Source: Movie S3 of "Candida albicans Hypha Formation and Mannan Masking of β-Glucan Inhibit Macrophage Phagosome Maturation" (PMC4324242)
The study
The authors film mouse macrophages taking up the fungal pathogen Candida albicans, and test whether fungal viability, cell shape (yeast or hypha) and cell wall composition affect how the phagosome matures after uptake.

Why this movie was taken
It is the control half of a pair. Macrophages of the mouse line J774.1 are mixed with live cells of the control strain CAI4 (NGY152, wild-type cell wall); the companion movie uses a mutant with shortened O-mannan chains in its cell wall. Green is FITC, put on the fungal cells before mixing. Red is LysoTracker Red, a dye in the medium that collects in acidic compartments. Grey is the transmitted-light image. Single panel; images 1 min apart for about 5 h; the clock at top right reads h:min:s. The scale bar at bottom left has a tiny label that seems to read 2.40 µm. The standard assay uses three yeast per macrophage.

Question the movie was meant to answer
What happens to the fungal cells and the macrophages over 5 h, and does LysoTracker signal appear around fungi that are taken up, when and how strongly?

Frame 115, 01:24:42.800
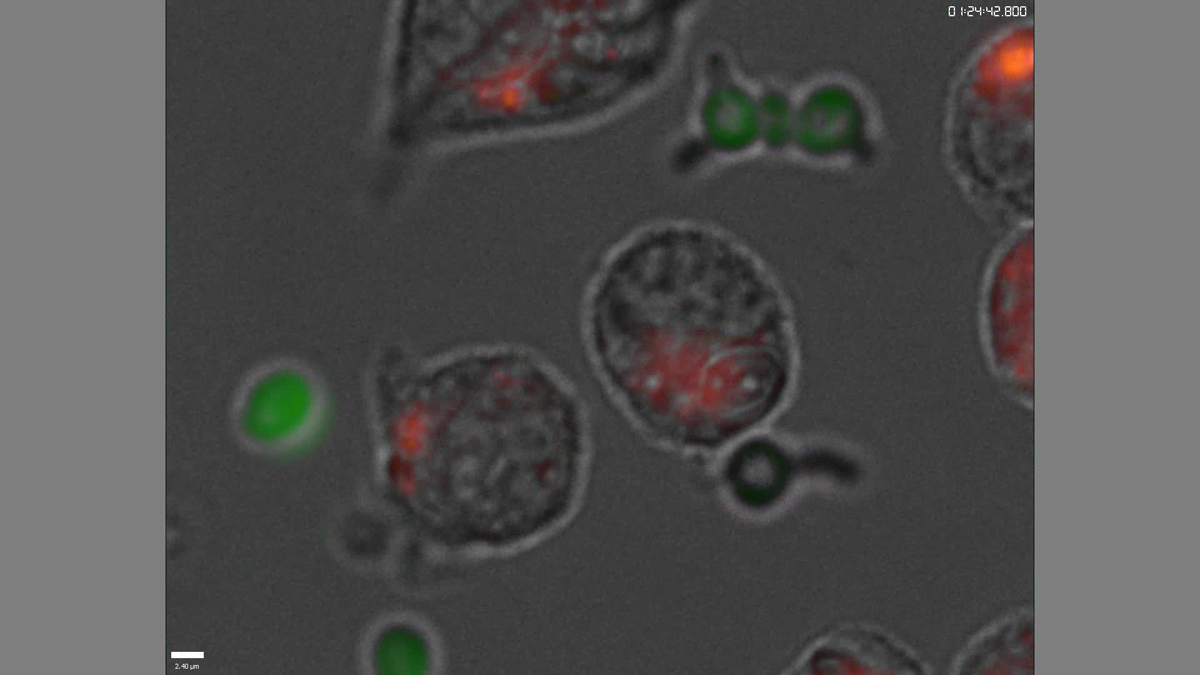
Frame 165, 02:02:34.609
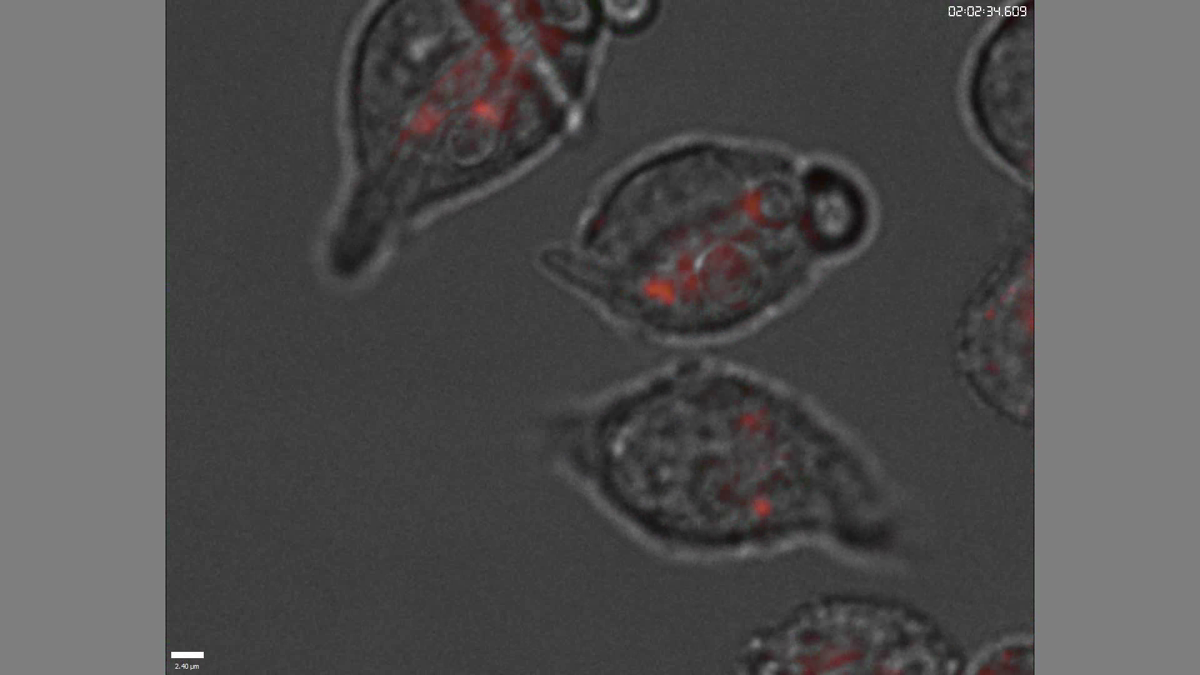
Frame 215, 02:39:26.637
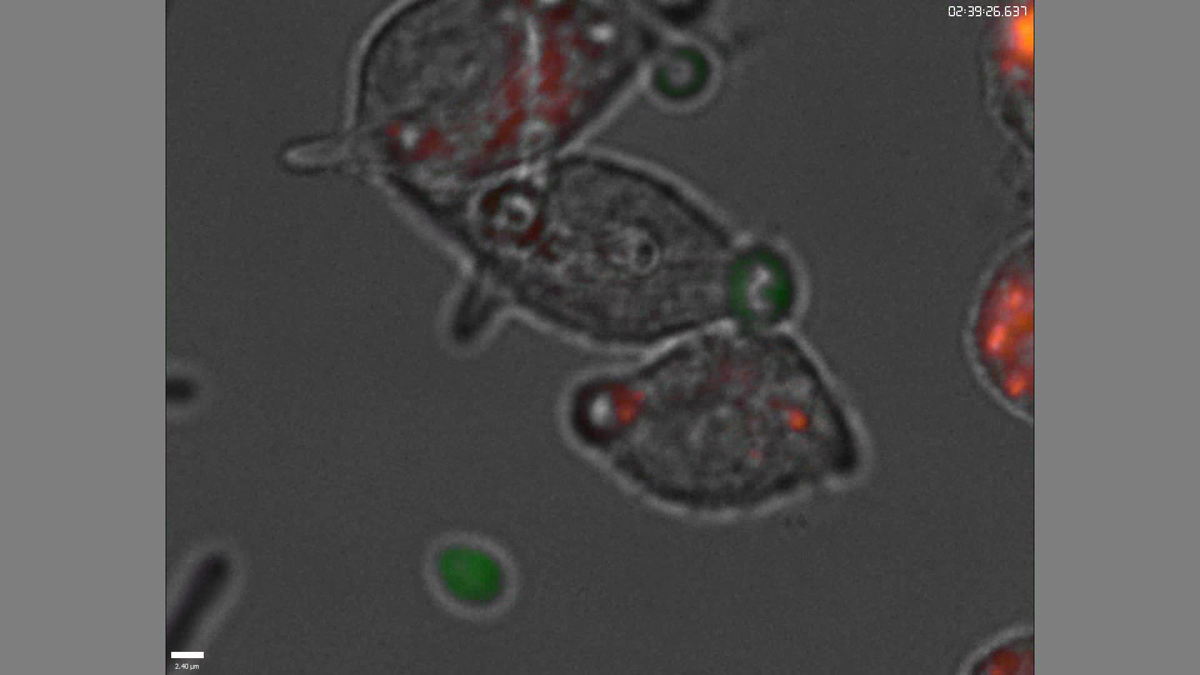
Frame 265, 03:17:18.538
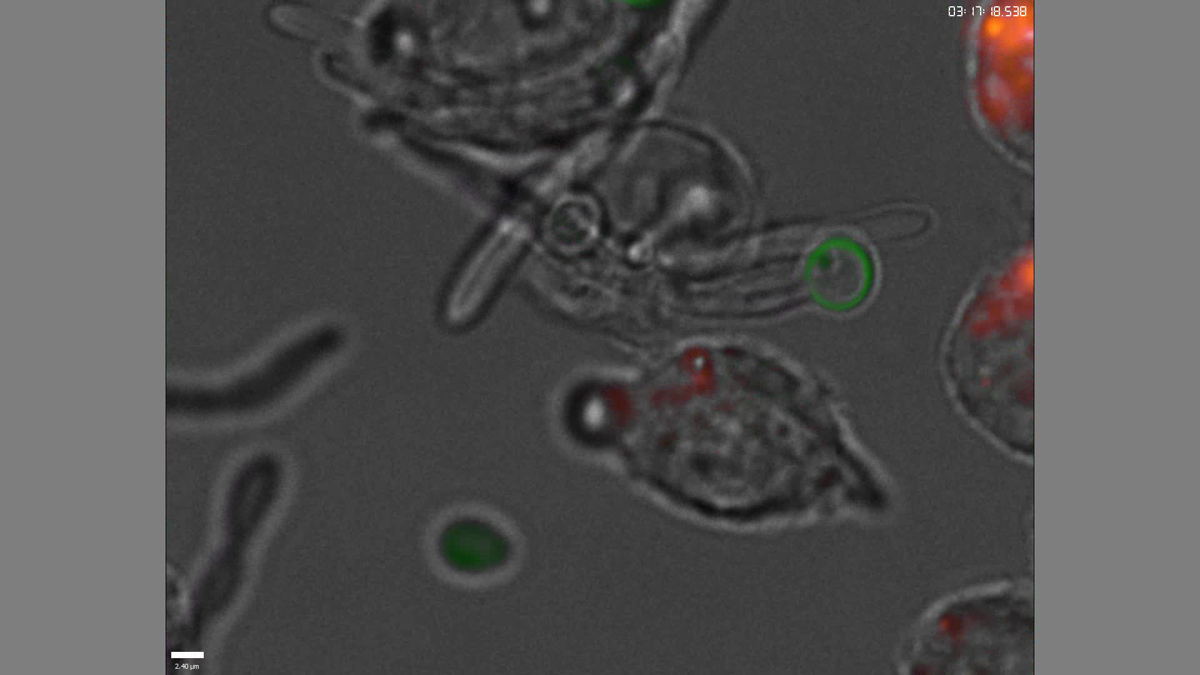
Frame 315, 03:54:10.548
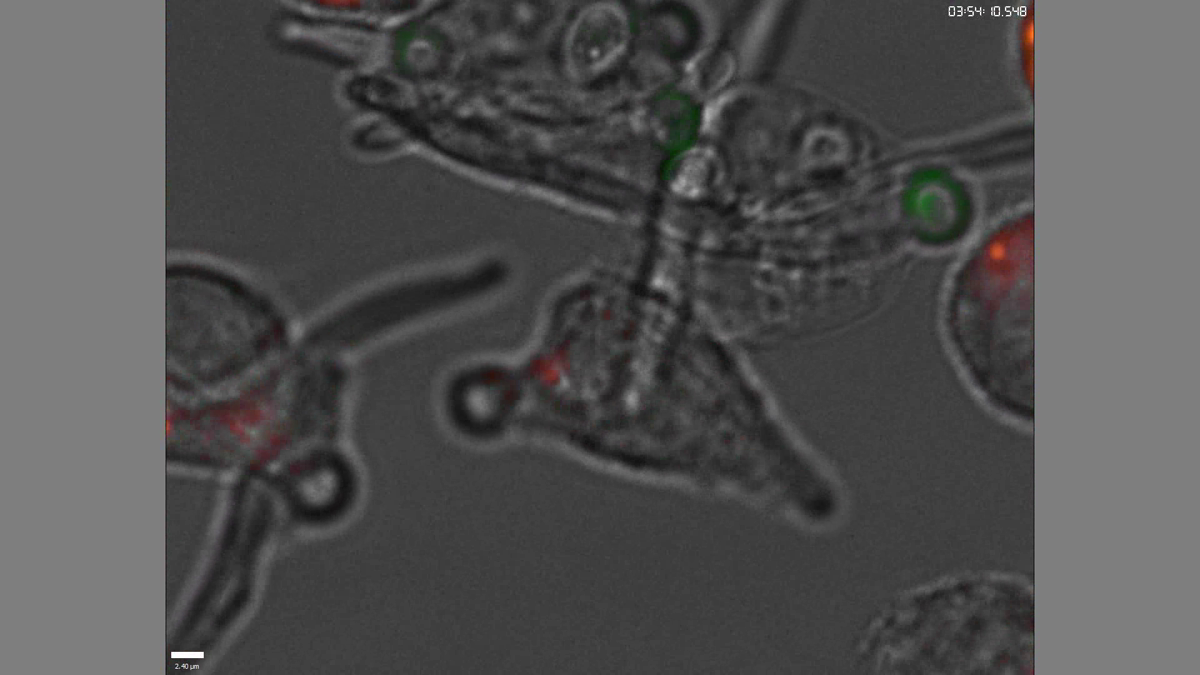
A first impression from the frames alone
Acidity is lost from the whole cell well before visible collapse. LysoTracker disappears from the whole cell within about a minute near 2:40, including organelles away from the fungi, and FITC returns to the chain yeast. The cell remains a coherent spindle at 2:41 and a rounded cell at 2:50, and the flattened, ballooned form appears by 2:58. A torn phagosome alone would be expected to neutralise one compartment. Inference: a cell-wide event such as ion or ATP loss, plasma-membrane pores or general lysosome failure comes first.

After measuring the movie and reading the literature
Acid signal fades before one macrophage collapses
In one fungus-filled macrophage, the acid-seeking dye faded over about six minutes, and the cell visibly began to collapse three to four minutes after the dye was gone; whether its outer membrane was already leaking was not tested.

The macrophage in question holds wild-type Candida with growing hyphae. The first reader saw its acid dye vanish from the whole cell within a minute, well before collapse. The event is real but slower, and it is one cell. The movie has no membrane-impermeant dye, calcium or ATP reporter, so the proposed causes are untested.

Dye outside the left-hand yeast's compartment falls in steps from 2:34 to 2:39 (52, 21, 15, 10, 14, 1 units). The compartment keeps most of its signal (37, 32, 28, 28, 28) until it drops to 13 and 0.1, and the yeast's FITC returns from zero at 2:40. The fall survives a stricter mask and three thresholds. The spindle holds until 2:42; the cell rounds at 2:43-2:44. Acid loss thus precedes visible collapse by 3-4 minutes. Red in the cell above changed by only 8% while the target fell 81%, so focus and bleaching do not explain the steep part.

Several measurements limit the interpretation. The right-hand yeast gained FITC at 2:34, just before the steep drop, and may mark an earlier phagosome opening; yet it flickered, and a yeast on another macrophage brightened in the same frame. In the upper infected macrophage the yeast compartment lost red first and the body later, so the body-first order is 1 of 2 cells. The lower macrophage lost almost all red around 1:50 and regained it half an hour later, so red loss in a single plane is not death by itself. Some early dimming is shared by other cells. No permanent loss was seen in the cells viewed in the mutant movie, but none clearly lysed there.

The source paper marks this cell and calls it ruptured at 4:00, after a panel at 2:25, so its figure skips the event. Fig 7 and Fig S1 do not show it, and the passages read do not describe it.

The general phenomenon is known: in pyroptotic macrophages LysoTracker declines gradually 6-9 minutes before the membrane leaks. Candida ruptures phagosomes, draws in lysosomes and exploits gasdermin D to escape. The likeliest reading (inference, about 65%) is lytic death with acid loss before visible collapse in this cell; leakage at or before 2:39 cannot be excluded. What remains new is one timed example in a Candida-filled cell.

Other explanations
1) Right-hand phagosome opens first and triggers the rest. For: FITC up at 208, just before the steep drop; the upper macrophage lost compartment red before body red. Against: flicker at 209, simultaneous greening of a yeast on another cell, no visible red ring there beforehand. About 30%; compatible with the main account.
2) Lysosomes consumed by fusion with the expanding phagosome (known biology, PMC7713255). For: body red falls while the left compartment stays red. Against: compartment red falls slightly rather than rising, and the final loss is abrupt. About 20% as a contributor.
3) Focus or display effect. For: the lower macrophage fell from 204-239 to 3 units (1:40 to 1:52) and recovered to about 175 by 2:20; some dimming at 205-209 is shared. Against: the target loss is permanent, in step with FITC gain and collapse, and upper-cell red stayed within 8% between 208 and 213. About 10% for the whole event.
4) The plasma membrane already leaked at or before 2:39 and the outline lagged. Not excluded without an impermeant dye; about 25-30%.
5) Bleaching: excluded by bright right-edge cells.
Figures overlap because the rivals are not all exclusive.

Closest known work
PMC6294780 (passages opened), nearest: pyroptotic macrophages, LysoTracker declines gradually 6-9 min before Sytox Green entry. Same order and time scale; differs in stimulus (LeTx, FlaTox), no fungus, and uses a membrane dye. Left as new: only that a similar sequence, timed to visible collapse, occurs in 1 Candida-filled cell.
PMC6134096 (passages opened): hyphal growth ruptures phagosomes and alkalinises the lumen; no cell-wide lysosome loss timed against lysis in the passages read.
PMC7713255 (passages opened): lysosomes insert into expanding Candida phagosomes; blocking this leads to rupture and death.
PMC8602704 (passages opened): GSDMD and candidalysin promote Candida escape, PI imaging; no LysoTracker timing in the passages.
PMC4363425 (passages opened): similar J774.1/LTR imaging, dye acquisition only.
PMC2775945 (abstract only): lysosomal permeabilisation in Nlrp1b-dependent death.

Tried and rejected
Bleaching and duplicate frames were rejected. A one-minute cell-wide switch was rejected by the trace. A general body-first order was rejected: the upper macrophage reversed it. Texture as an automatic collapse marker was uninformative, so collapse was timed by eye. Masks were hand-placed; three thresholds and two exclusion radii agree. The reversible dimming in the lower cell shows that red loss alone is not proof of death. Late lower-cell values are small and its yeast position approximate, so no order is claimed there.

